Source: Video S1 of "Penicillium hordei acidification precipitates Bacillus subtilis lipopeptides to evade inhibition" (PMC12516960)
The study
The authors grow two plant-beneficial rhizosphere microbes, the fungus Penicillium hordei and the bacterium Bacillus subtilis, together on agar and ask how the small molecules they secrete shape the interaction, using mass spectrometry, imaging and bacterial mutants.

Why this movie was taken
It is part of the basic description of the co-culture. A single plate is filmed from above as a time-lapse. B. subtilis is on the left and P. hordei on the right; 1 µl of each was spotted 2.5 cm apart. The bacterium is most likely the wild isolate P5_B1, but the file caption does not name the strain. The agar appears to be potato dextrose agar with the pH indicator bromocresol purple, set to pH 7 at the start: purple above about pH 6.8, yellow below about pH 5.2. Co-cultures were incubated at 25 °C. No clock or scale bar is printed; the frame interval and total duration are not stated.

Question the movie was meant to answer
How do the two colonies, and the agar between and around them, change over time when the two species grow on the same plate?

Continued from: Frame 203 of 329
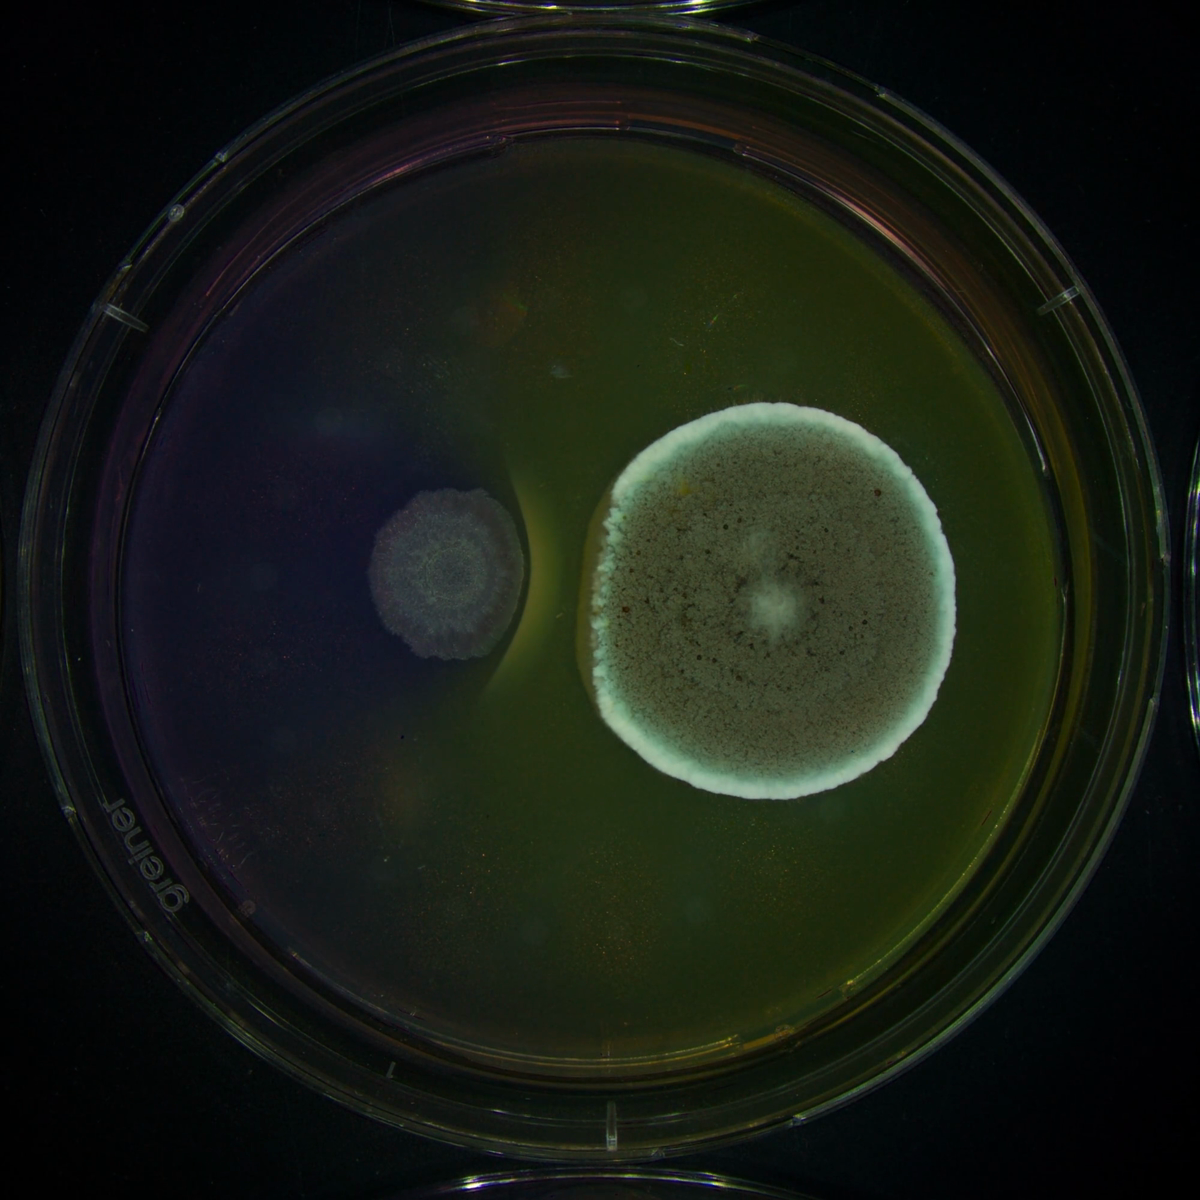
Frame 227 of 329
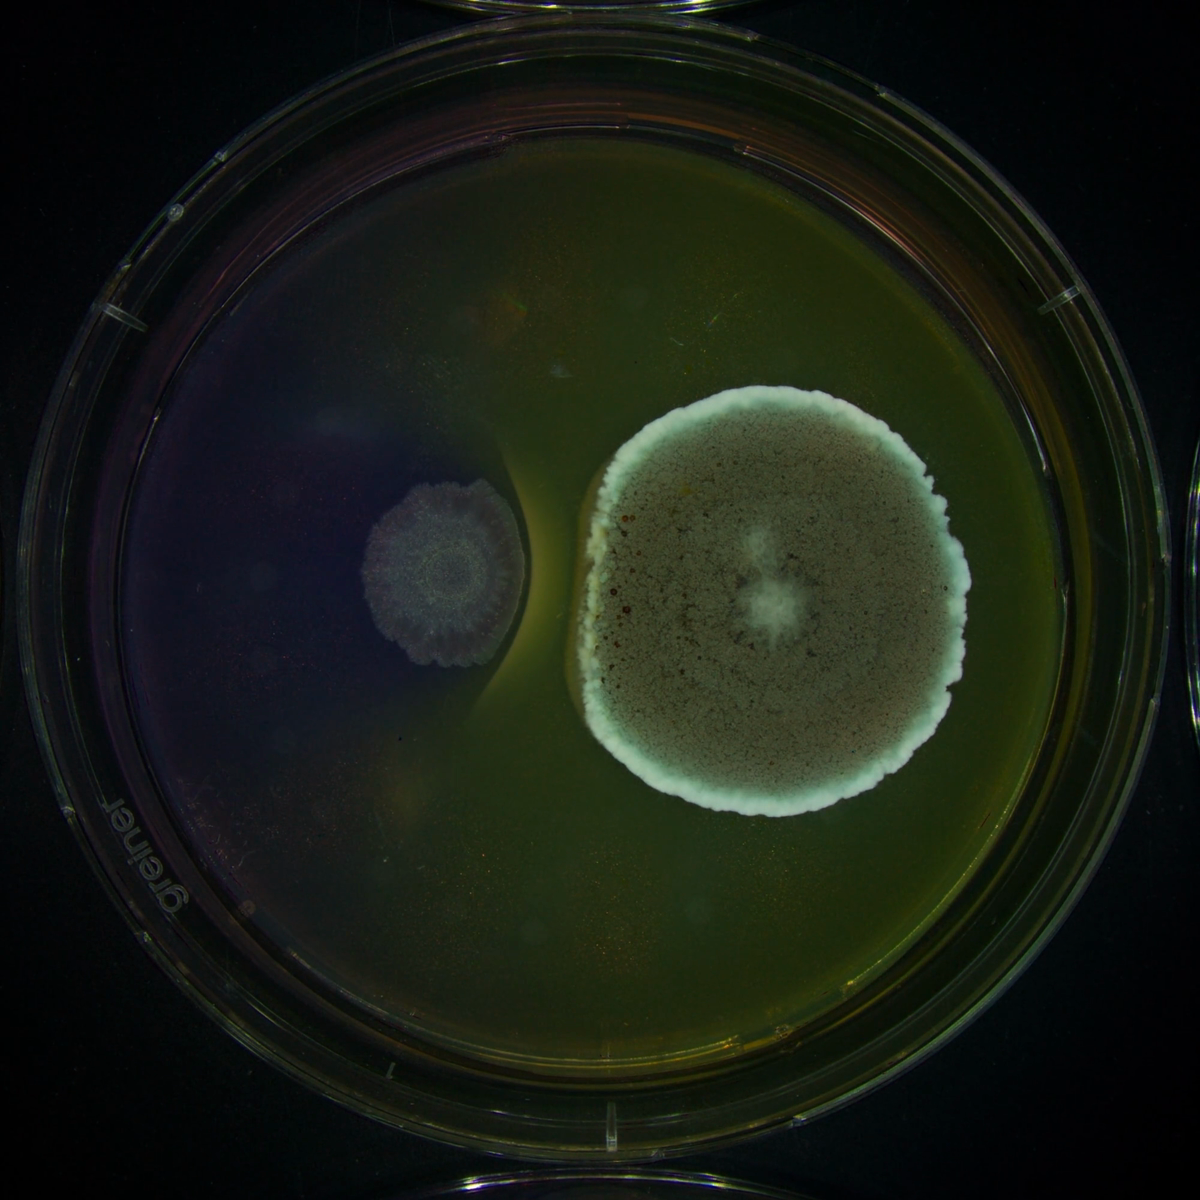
The outermost front of *P. hordei* facing *B. subtilis* now nearly stalls, while white mycelium fills in behind it. The brownish border, which had almost kept pace with the free margins until about frame 203, advances only about 0.4 mm and halts near the crescent's outer edge. The white margin gains about 0.6 mm directly opposite the bacterium and 0.9 mm beside that point, against roughly 1 to 1.4 mm on the free flanks. That order fits sparse or submerged hyphae leading and aerial mycelium following. The stall close to the crescent suggests an inhibitor that reaches its effective concentration there, although the border could be pigment.

From about frame 215 the margin facing away from the bacterium also becomes notched as some hyphal sectors outpace others. Lobing alone is therefore weak evidence of bacterial antifungals; ageing, drying or the nearby dish wall could cause it.

Reddish-brown exudate droplets multiply and enlarge mainly on the flank facing *B. subtilis*, so secretion there may be a local response to bacterial metabolites. White tufts spread at the colony centre, probably new aerial hyphae overgrowing conidia.

*B. subtilis* gains about 0.6 mm on its free sides but almost nothing toward the fungus, strengthening the case for mutual restraint. Bromocresol purple shows its side still less acidic, so the pH boundary holds.

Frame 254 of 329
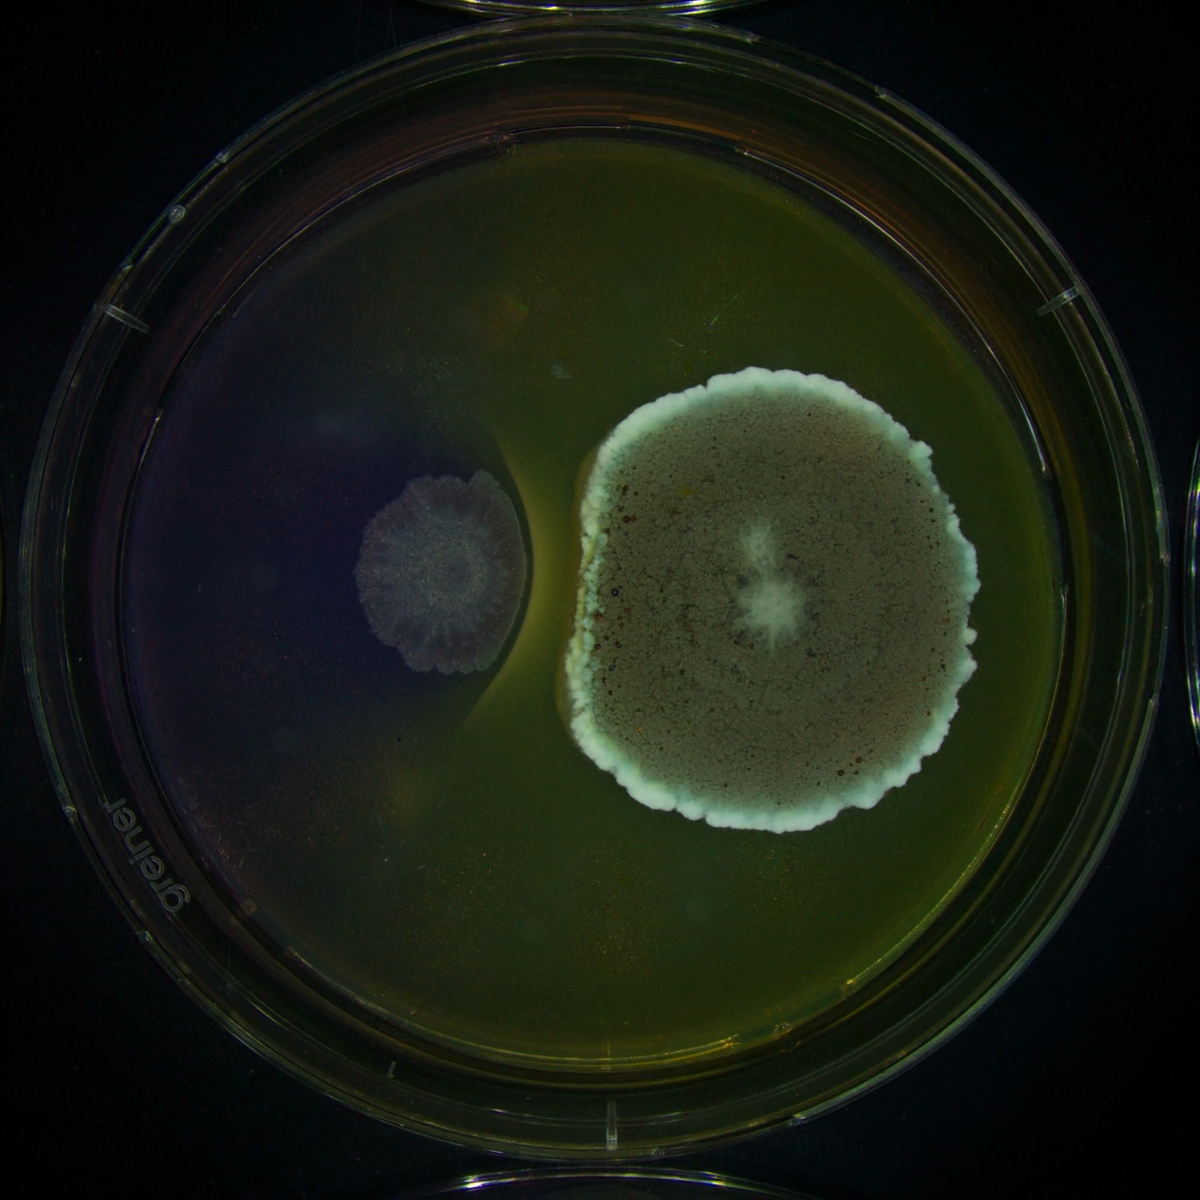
*P. hordei* stays held back most strongly directly opposite *B. subtilis*, and its white mycelium has now almost caught up with the stalled front. The mid-facing white margin gains only about 0.3 mm while its flanks bulge 1 to 1.4 mm, turning the straight edge slightly concave. An indentation centred on the bacterium fits a locally supplied inhibitor better than general ageing, although shared nutrient depletion would have similar geometry. The opposite margin also slows, to about 0.6 mm, against 1.1 to 1.3 mm on the sides, perhaps because the dish wall limits nutrients.

The restrained rim becomes lumpier and more strongly yellow, suggesting stressed, densely branched hyphae with altered pigment metabolism. Exudate droplets now also appear on flanks away from the bacterium, so my local-response reading of secretion weakens; age probably contributes.

*B. subtilis* grows about 0.5 to 0.7 mm on its free sides and barely toward the fungus, while radial folds become clearer, probably in its biofilm. The crescent and bromocresol purple boundary hold almost still.

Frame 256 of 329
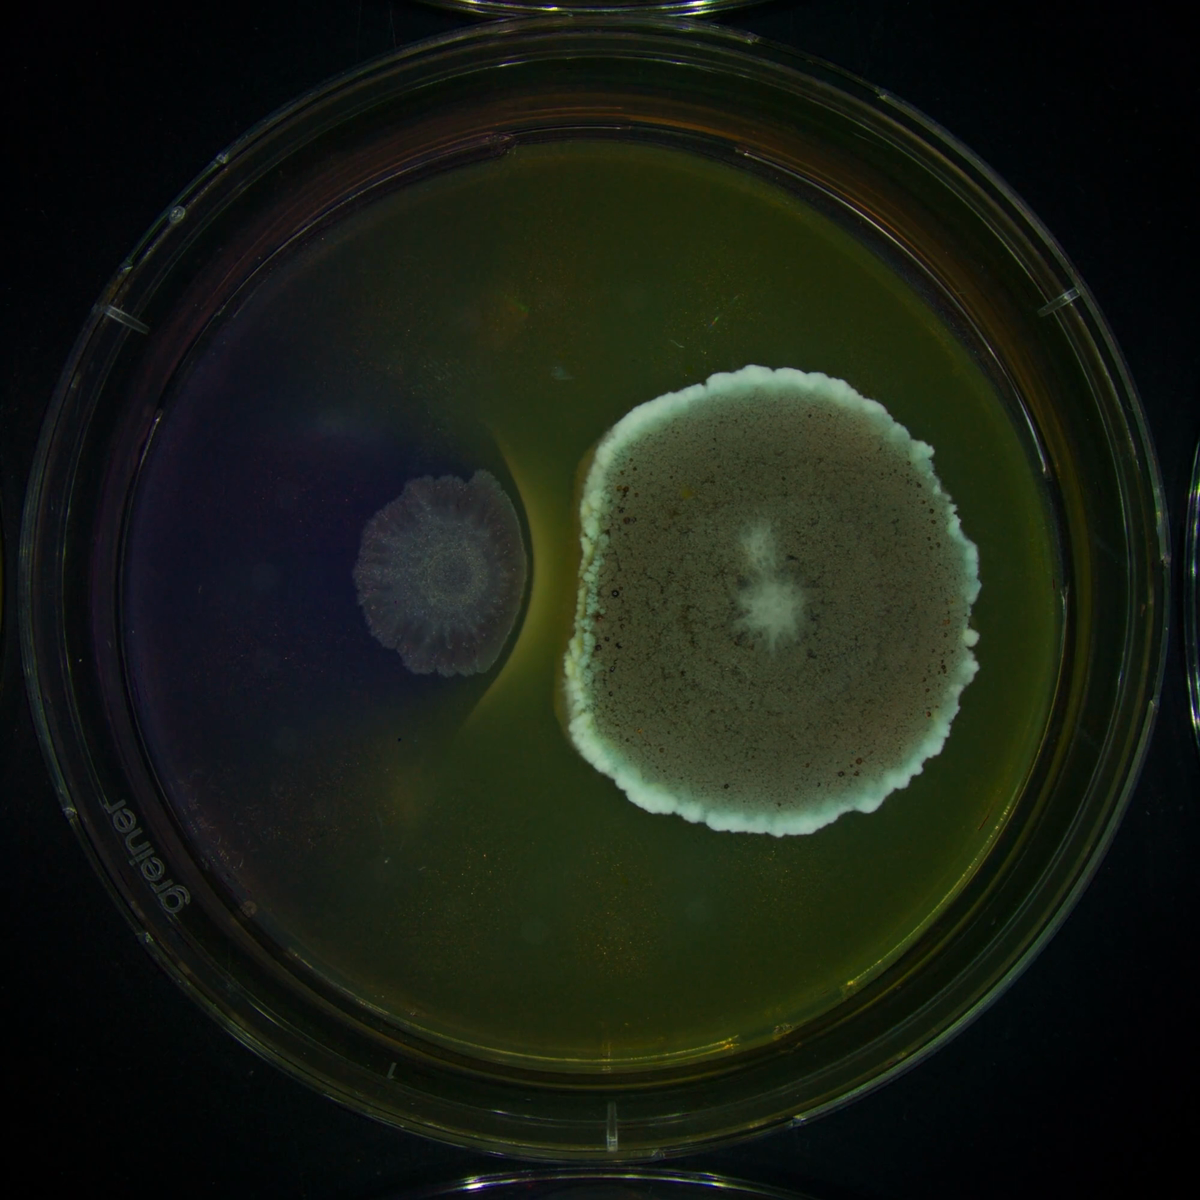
Neither colony visibly changes state over these two frames, so the standoff between *P. hordei* and *B. subtilis* persists. Fungal tip growth amounts to no more than about 0.2 mm on the free flanks, close to what can be resolved, and the lumpy, yellowed margin opposite the bacterium stays essentially in place. The concave front, the brownish border ahead of it, the exudate droplets and the white central tufts all persist, so the restrained rim is a lasting state and not a brief fluctuation. This interval is too short to show whether an inhibitor or spent nutrients maintain it.

*B. subtilis* keeps its folded, lobed free margin and smoother facing edge, with at most a trace of outward spread. Bromocresol purple still reports less acidic agar on the bacterial side, and the pale crescent remains at that boundary. A standing boundary fits continued bacterial neutralisation balancing fungal acid, although slow diffusion alone would also look unchanged over so short a time.

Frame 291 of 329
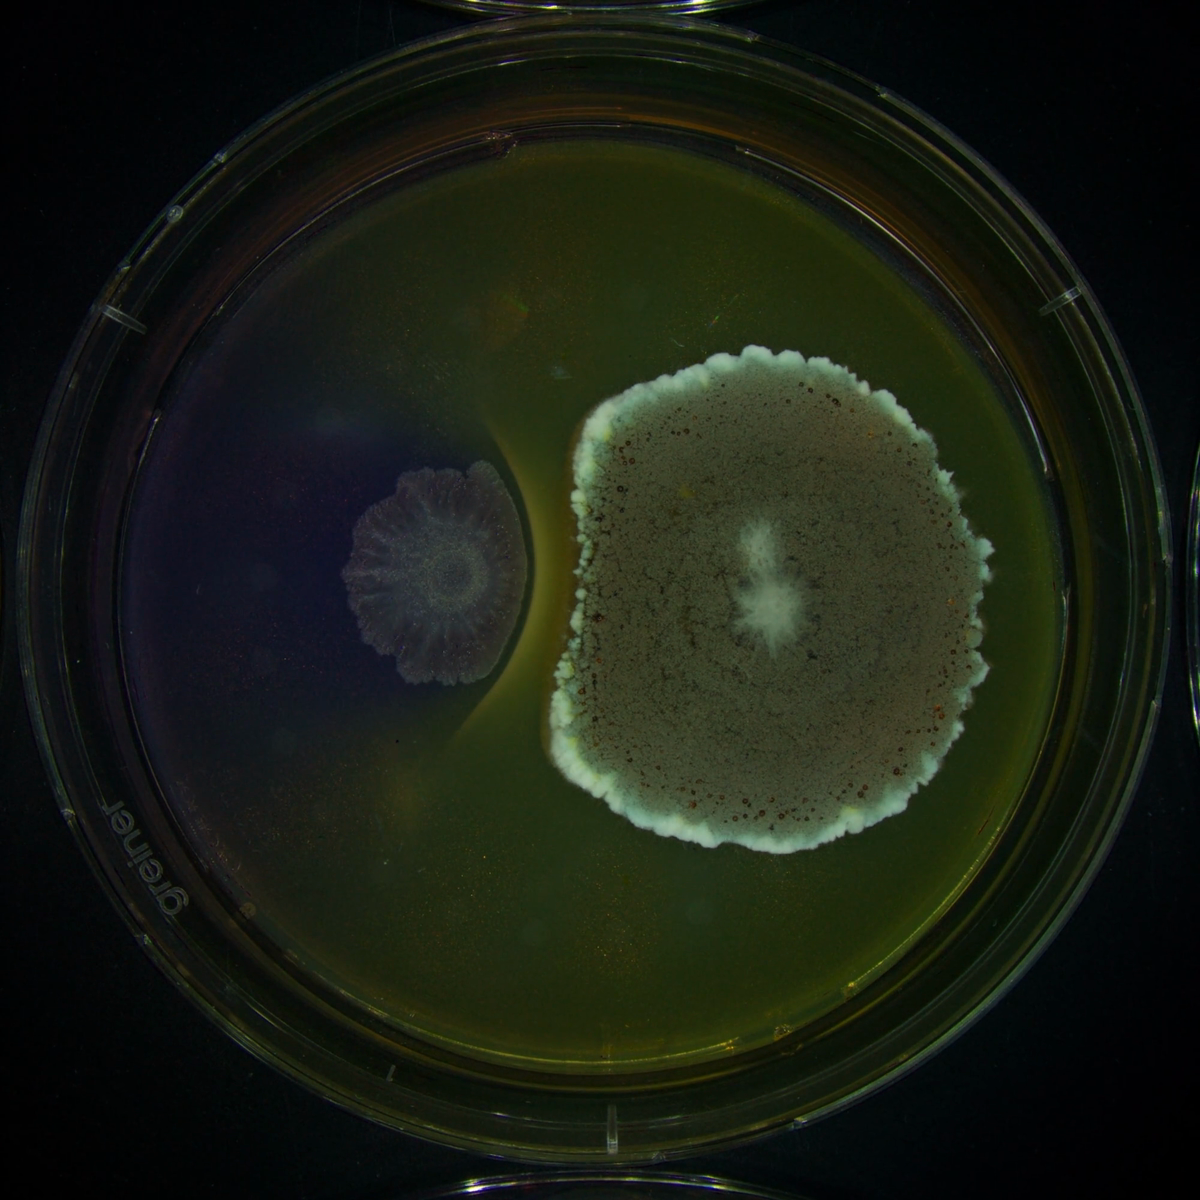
*P. hordei* keeps growing around its restrained flank, so the indentation opposite *B. subtilis* deepens. The mid-facing margin gains at most about 0.3 mm, while the two shoulders beside it advance about 2 mm, faster than the sides at about 1.6 mm and the far margin at about 0.7 mm. The shoulders are therefore the colony's fastest sectors, only millimetres from its slowest. The stalled rim also changes: its continuous white band thins to beads as probable conidia fill in almost to the edge. Conidiation is therefore not blocked there; extension is what remains limited, as either a local inhibitor or spent nutrients could cause.

Exudate droplets multiply beneath the rim around most of the colony, and yellow flecks appear on the shoulders and the far side. Both now look more like ageing than a response confined to the bacterial flank. The central white tufts keep spreading, but more slowly.

*B. subtilis* spreads about 0.7 to 0.9 mm on its free sides but not measurably toward the fungus. Its smooth facing edge tracks the stationary crescent and bromocresol purple boundary, so acidity or the material itself may be holding it back.

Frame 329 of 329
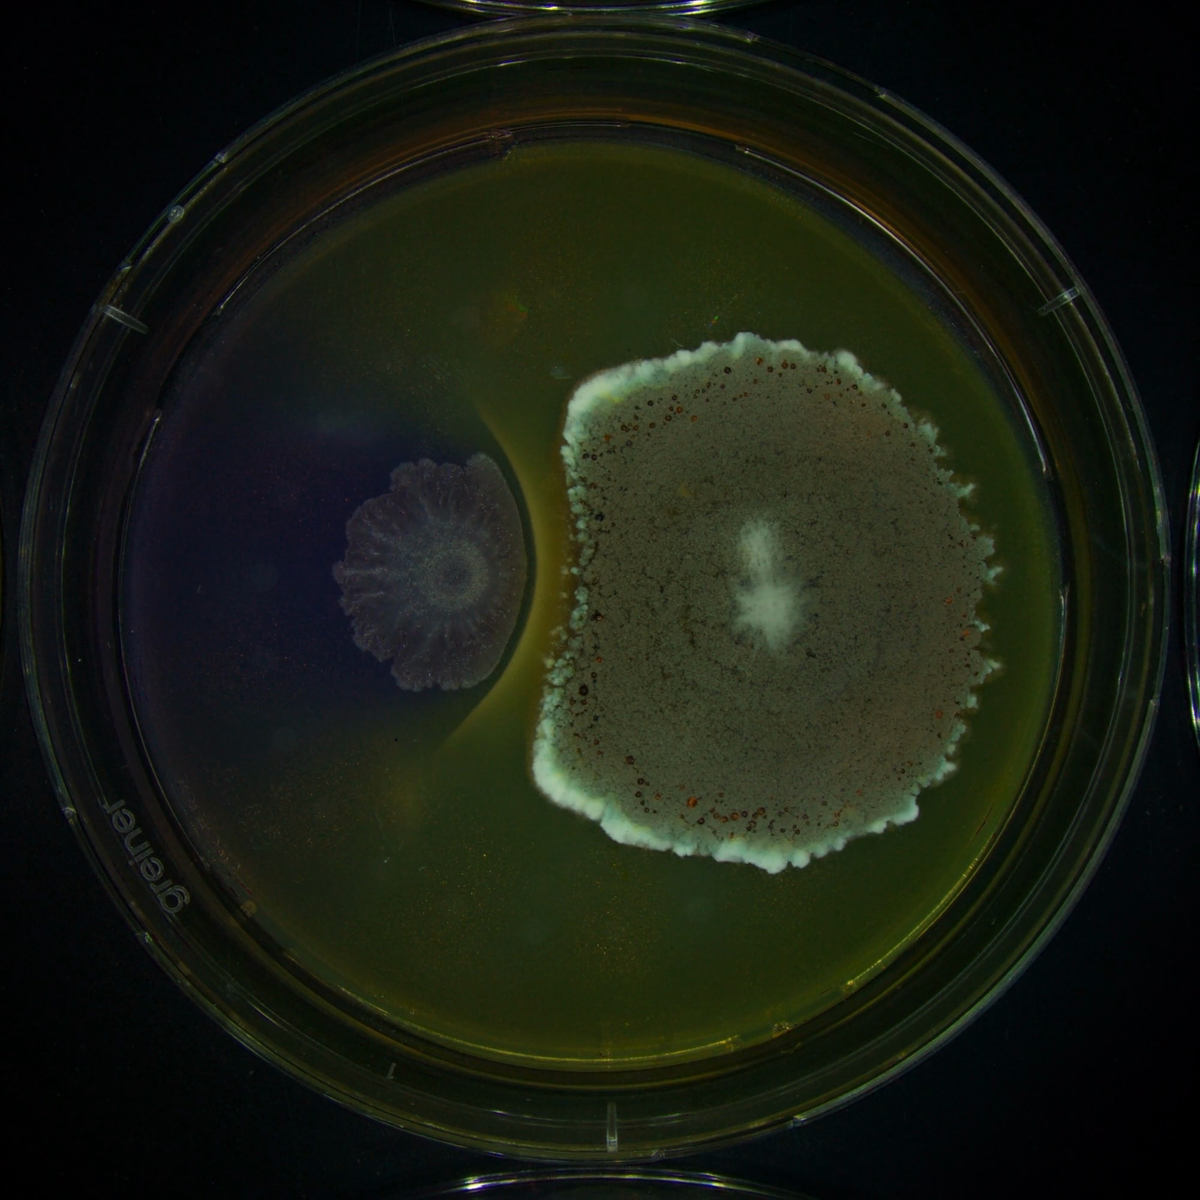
*P. hordei* still grows fastest on the two shoulders flanking its stalled sector, so it is starting to wrap around the *B. subtilis* side. The shoulders advance about 1.6 to 2.1 mm and the sides about 1.2 mm, while the mid-facing rim remains a broken row of beads. Small tufts and specks, probably hyphal outgrowths, appear just ahead of it, and the agar strip they enter turns browner, perhaps from accumulating pigment. Such a sharp contrast over a few millimetres favours a diffusible inhibitor supplied by the bacterium, although the shoulders may also meet less-depleted agar. The far margin gains only about 0.5 mm at its tips and frays into separate tufts, so spent nutrients or the dish wall can slow hyphae without the bacterium nearby.

*B. subtilis* spreads about 0.5 mm away from the fungus but barely toward it. The crescent's arms lengthen slightly along the bromocresol purple boundary, consistent with continued precipitation there. At the end the colonies remain about 4 mm apart, having reshaped each other's growth without visible contact; which secreted molecules are responsible remains unresolved here.

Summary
*P. hordei* and *B. subtilis* reshape each other's growth across shared agar without visible contact. The frame interval is unknown, so times are frame numbers. *B. subtilis* briefly and faintly acidifies its own agar (about frames 7 to 18) and then reverses this. *P. hordei* spreads by tip growth, overtakes the bacterium by frame 42 and keeps acidifying: bromocresol purple shows acid, from organic acids or proton export, nearing *B. subtilis* by about frame 119. Probable conidia appear in the oldest mycelium from about frame 71 and cover most of the colony by frame 164.

From about frame 150 a pale crescent forms where acidified agar meets the less acidic bacterial side. The facing white fungal margin begins to lag at about the same time. A brownish border ahead of it advances until about frame 203 and then nearly stalls close to the crescent; the edge is concave by frame 254. *B. subtilis* almost stops spreading toward the fungus but widens and folds elsewhere. From about frame 254 fungal shoulders are the fastest-growing sectors, leaving a gap of about 4 mm at frame 329. Diffusible bacterial inhibitors probably restrain the hyphae, while acid or the crescent material may restrain the bacteria; shared nutrient depletion remains possible.

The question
The movie clearly answers how this plate changes, but only partly why. Both colonies start round (frame 102) and become asymmetric: the fungus flattens, then indents, while the bacterium spreads mainly away (frames 164, 227 and 329). The agar acidifies outward from the fungus until most of the plate has shifted, except a persistent less acidic zone around and behind *B. subtilis*. Between them, the crescent appears before contact, then brightens and lengthens (frames 164 to 329). A second co-culture plate from the same paper, its strain unlabelled here and its spots slightly closer, shows no crescent and no indentation, and there the fungus reaches and overgrows the bacterium. The stand-off is therefore not inevitable when these species meet, although that comparison cannot name the molecule. Without single-species controls, ageing, nutrients and the dish wall remain partly confounded, and the missing frame interval prevents true growth rates.

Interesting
1. The crescent forms at the pH boundary, so a bacterial metabolite may precipitate on meeting fungal acid. Surfactin is a candidate: it is recovered from broth by acid precipitation (PMC9694401) and inhibits *Aspergillus niger* (PMC11130161). I am fairly confident of the location and unsure of the identity. Mass spectrometry of excised material, surfactin-deficient mutants and acid spotted in place of the fungus would test this.

2. *B. subtilis* seems to shield agar from acidification: agar behind it stays as deprotonated as at the start, while agar equally far from the fungus in other directions acidifies strongly. *B. subtilis* also restricts acidification by *A. niger* (PMC11130161), and its biofilms can raise pH through acetoin synthesis, without need of the ammonia genes tested (PMC10936434). Active neutralisation is likely, and its early acid pulse and recovery fit; uptake of acids is an alternative. pH microelectrodes, an acetoin-deficient mutant and a fungus-only plate would test it.

3. A brownish border outran the lagging white margin (frames 164 to 203) and then stalled near the crescent while white mycelium filled in behind it. Submerged hyphae may advance while aerial growth is suppressed, until an inhibitor stops them too. Confidence is low, since secreted pigment would look similar. Microscopy of agar sections with a cell-wall stain would distinguish them, and fengycin- or surfactin-deficient mutants would show whether bacterial lipopeptides cause the stall.

